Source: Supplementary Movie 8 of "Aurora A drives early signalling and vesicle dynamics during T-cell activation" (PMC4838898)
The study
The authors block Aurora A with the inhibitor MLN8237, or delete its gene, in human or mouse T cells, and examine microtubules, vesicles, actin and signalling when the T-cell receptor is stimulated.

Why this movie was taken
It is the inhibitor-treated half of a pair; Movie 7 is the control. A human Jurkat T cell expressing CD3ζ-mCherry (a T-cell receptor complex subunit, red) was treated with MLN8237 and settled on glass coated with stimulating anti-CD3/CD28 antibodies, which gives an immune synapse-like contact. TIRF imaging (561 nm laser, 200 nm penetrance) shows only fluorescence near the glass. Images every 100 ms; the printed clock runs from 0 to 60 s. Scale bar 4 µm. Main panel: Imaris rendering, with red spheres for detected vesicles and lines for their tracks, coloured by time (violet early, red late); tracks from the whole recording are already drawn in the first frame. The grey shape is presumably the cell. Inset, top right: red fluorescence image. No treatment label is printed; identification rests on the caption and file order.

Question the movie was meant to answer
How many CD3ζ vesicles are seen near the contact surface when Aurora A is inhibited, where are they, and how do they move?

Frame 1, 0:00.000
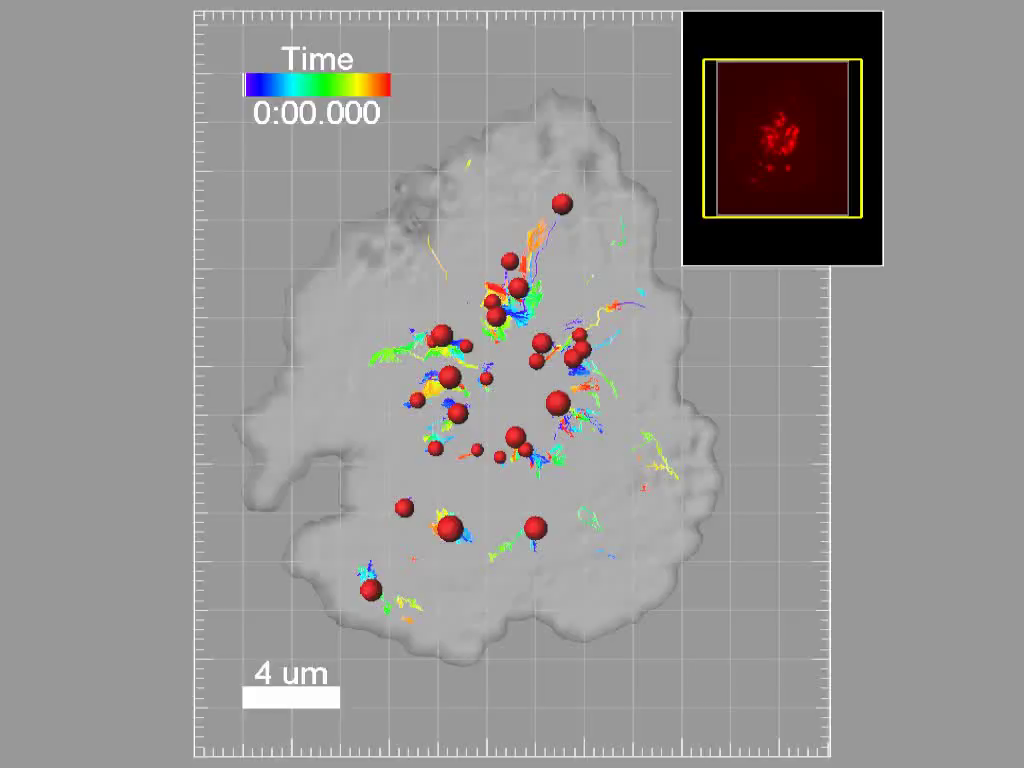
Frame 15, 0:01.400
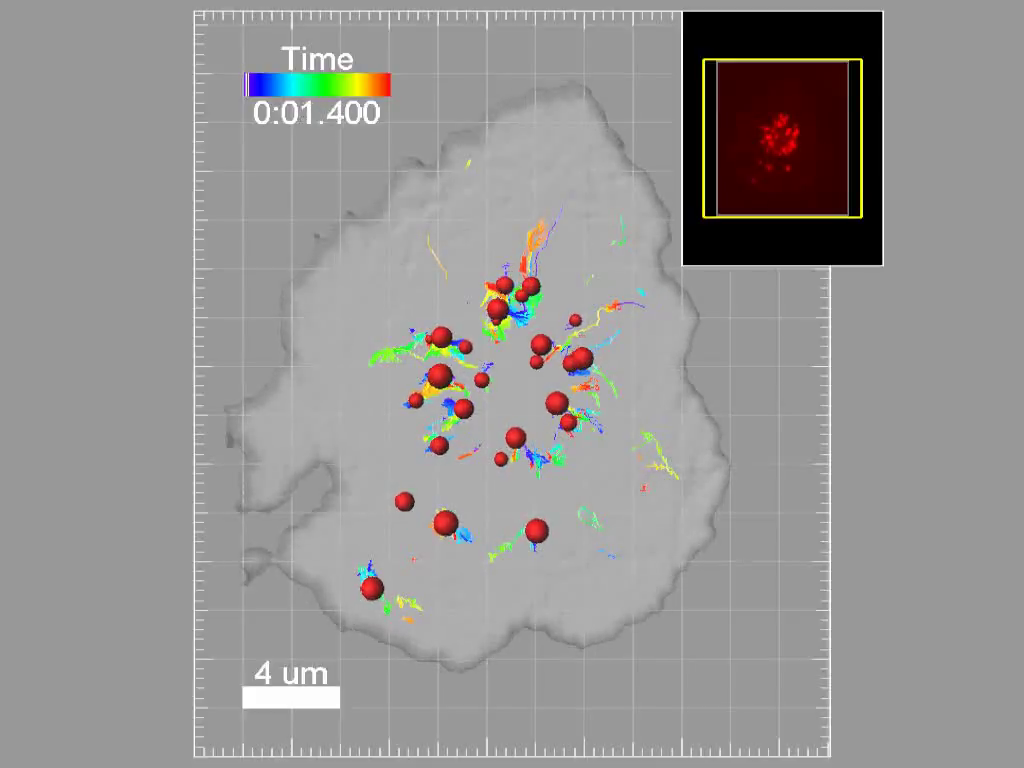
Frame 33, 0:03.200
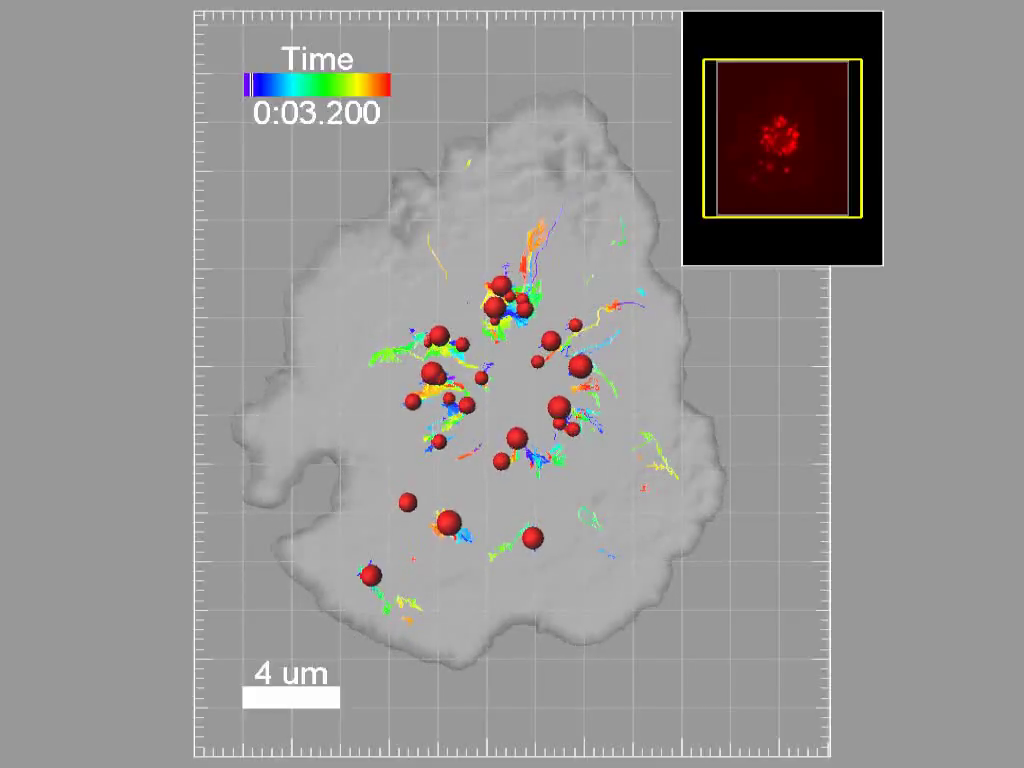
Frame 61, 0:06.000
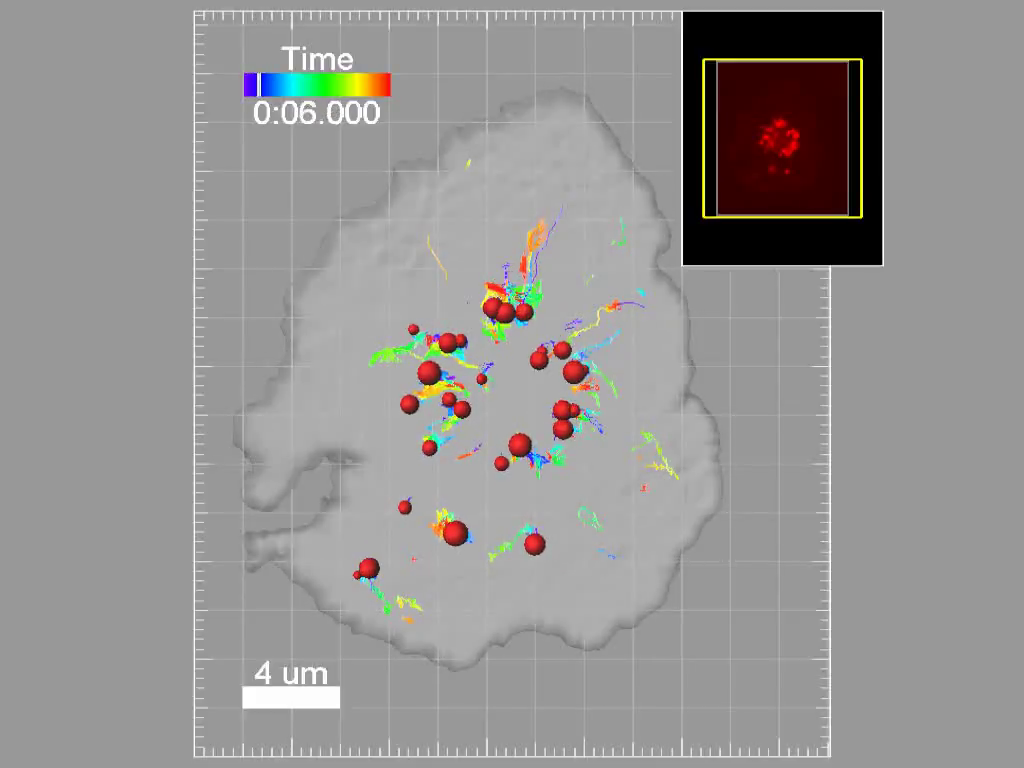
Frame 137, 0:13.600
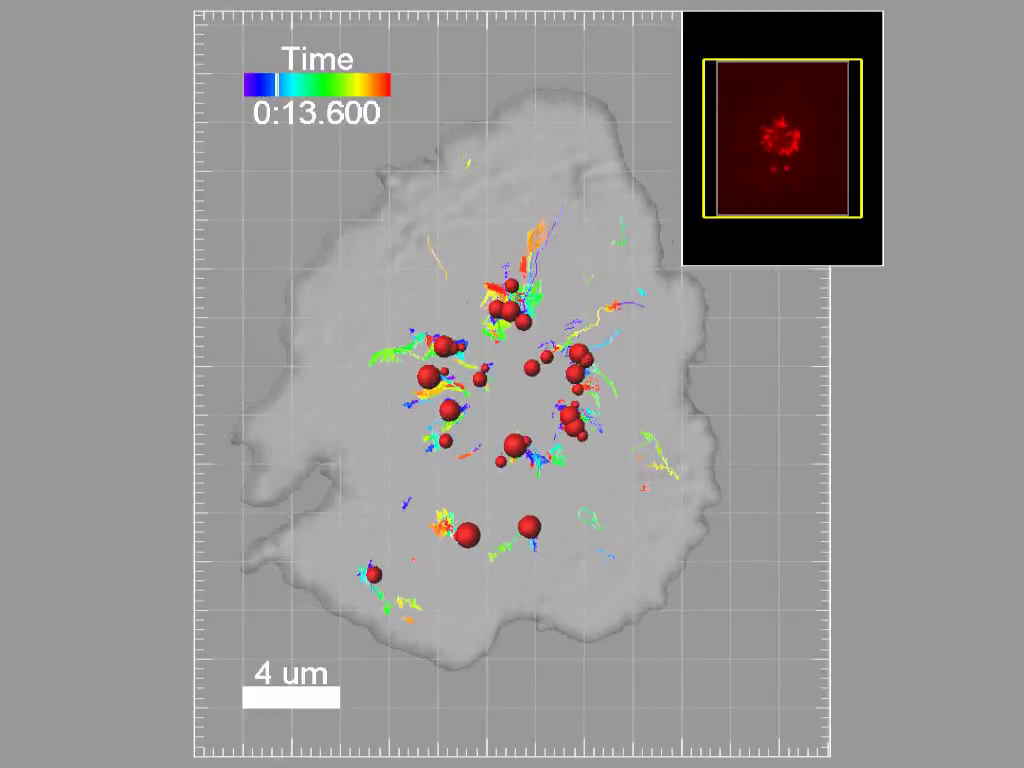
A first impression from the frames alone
Even the short, confined CD3ζ movements appear stretched along spokes around the empty centre. Seen: many pre-drawn tracks on the left, upper, upper-right and lower-left parts of the ring are elongated roughly along radii. The open centre stays in nearly the same place and at a similar size for 60 s while individual spots come and go. Inference: many vesicles described as merely jiggling may be confined on radial filaments rather than held by an isotropic tether. That would make the empty centre the focus of a microtubule aster, with cargo stopped about 3 µm short of it. Known from other work: T-cell microtubules radiate from a centrosome near the synapse, and CD3ζ endosomes gather around it. Neither structure is labelled here, and some lower and right-flank tracks do not fit a simple spoke. The drug might reduce long runs while leaving cargo on its tracks, but one cell cannot show that.

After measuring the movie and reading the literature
Drug-stalled T-cell vesicles jiggle along spokes
In one T cell filmed with its Aurora A kinase blocked, receptor-carrying vesicles that hardly travel still jiggle mainly towards and away from one central point, which would fit vesicles still held on the cell's spoke-like cables, though the cables were not labelled.

No microtubule or centrosome is labelled in this movie, so what holds the vesicles is inferred. What can be measured is how they move, in one inhibited and one control cell.

When a T cell meets a stimulating surface, its centrosome moves to the contact and microtubules fan out. Vesicles carrying CD3z travel on them. The source paper reports that blocking Aurora A leaves fewer and slower vesicles and almost completely prevents movement around the centrosome.

In the inhibited cell (1 of 1), the small movements that remain are directional. Confined tracks (72) have about 2.6 times more variance along the radius than across it, and 83% are more radial than tangential. Counting each location once, 22 of 24 are radial (92%). Isolated spheres and tracking of the raw fluorescence agree, with weaker effects. The long axes converge about 0.55 um from a centre fitted to positions alone. The right flank fits, contrary to the first reader; the lower-left and far peripheral tracks do not. A map-based test on the inset came out negative.

The control cell (1 of 1) shows the same pattern, slightly weaker for confined tracks. The spokes are therefore present without the drug and, in this cell, remain with it. In another inhibited cell microtubule tips still radiate from one focus; the paper shows them fewer and the centrosome unmoved. The simplest inference is that vesicles in this cell are still guided by radial microtubules. Motor stepping cannot be told from sliding of the microtubules themselves, and actin is not excluded. Three inhibited or knockout primary cells in Movie 9 show no such ring or spokes by eye, so no wider claim is made.

The open centre is weaker. Detected vesicles are densest 2-3 um from it, but spheres appear within it for the first 45 s, it contains diffuse CD3z signal, and the control profile depends on the centre chosen. Cargo halted short of the centrosome is one of several readings.

Confined cargo rocking along its track is already known: paused Rab6A vesicles show strip-like, apparently microtubule-bound movement. The source paper prints this cell's tracks in Fig. 4c but plots only number and speed. What is left is one new example, and a caution that reduced travel need not mean lost attachment. Radial and tangential variance in the 28 control and 39 treated cells of Fig. 4d, and imaging CD3z with tubulin and a centrosome marker, would test it.

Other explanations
For the radial jiggling (with the 70% above, these sum to 100%):
1. Radial actin fibres or flow, about 12%. For: spread T cells have radial actin flow (established knowledge). Against: mean net radial displacement is small and outward, +0.12 um, with runs over 1 um 3 out and 4 in. Not tested with an actin label.
2. Spots that are surface receptor clusters, about 5%. CD3z-mCherry also labels the membrane; reversing movement and long runs argue against this for most.
3. Breathing or translation of the cell, about 3%. Common radial step 0.021 um against individual 0.086 um; result holds with and without drift correction.
4. Tracking or rendering artefact, about 3%. Isolated spheres, x/y near 1 and inset tracking agree.
5. Other radial constraint (membrane folds, intermediate filaments), about 7%. Untested.

Within the 70%: motor stepping, and vesicles fixed to microtubules that themselves slide lengthwise, cannot be separated here.

For the open centre: an organelle or nucleus close to the glass, a deeper pericentrosomal pool (fits the haze), failed detection on the haze, or choice of centre; together about 75%.

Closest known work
Nearest opened: PMC12937800 (passages). Paused Rab6A vesicles make confined jiggling movements, some in a strip-like pattern consistent with microtubule orientation, and pauses are argued to be microtubule-bound, motor-driven. Same: confined cargo motion stretched along a presumed track. Differs: other cargo, no T-cell synapse, no Aurora A, no common focus.

PMC4838898 (source, opened): same cell; fewer and slower vesicles, microtubule tracks assumed; residual direction not measured in the passages read.

PMC5482975 (passages): endolysosomes pause at microtubule crossings and move on and off axis. Same: filament-linked pausing. Differs: microtubules imaged and stabilised, no synapse.

Search openings only: PMC5964120, PMC10374013, PMC2943471, PMC6125338.

Left as new: in one inhibited T cell, confined CD3z vesicle movement is radially stretched about one focus.

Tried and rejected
- Structure-tensor maps of the inset came out negative about the ring centre. The ring's own shape probably dominates them (inference); direct inset tracking was positive in both cells.
- Translation, ring breathing, overlapping spheres, identity swaps and x/y bias tested.
- Open centre as a clean drug-specific gap: weakened, because spheres occur in it early on and the control profile depends on the chosen centre.
- Steady inward flow: not supported.
- Movie 9 viewed, not tracked.
- A check stopped early and a check gave no output; rerun in checks.
- Not run for lack of calls: neighbour correlation of motion, and supplement page images.

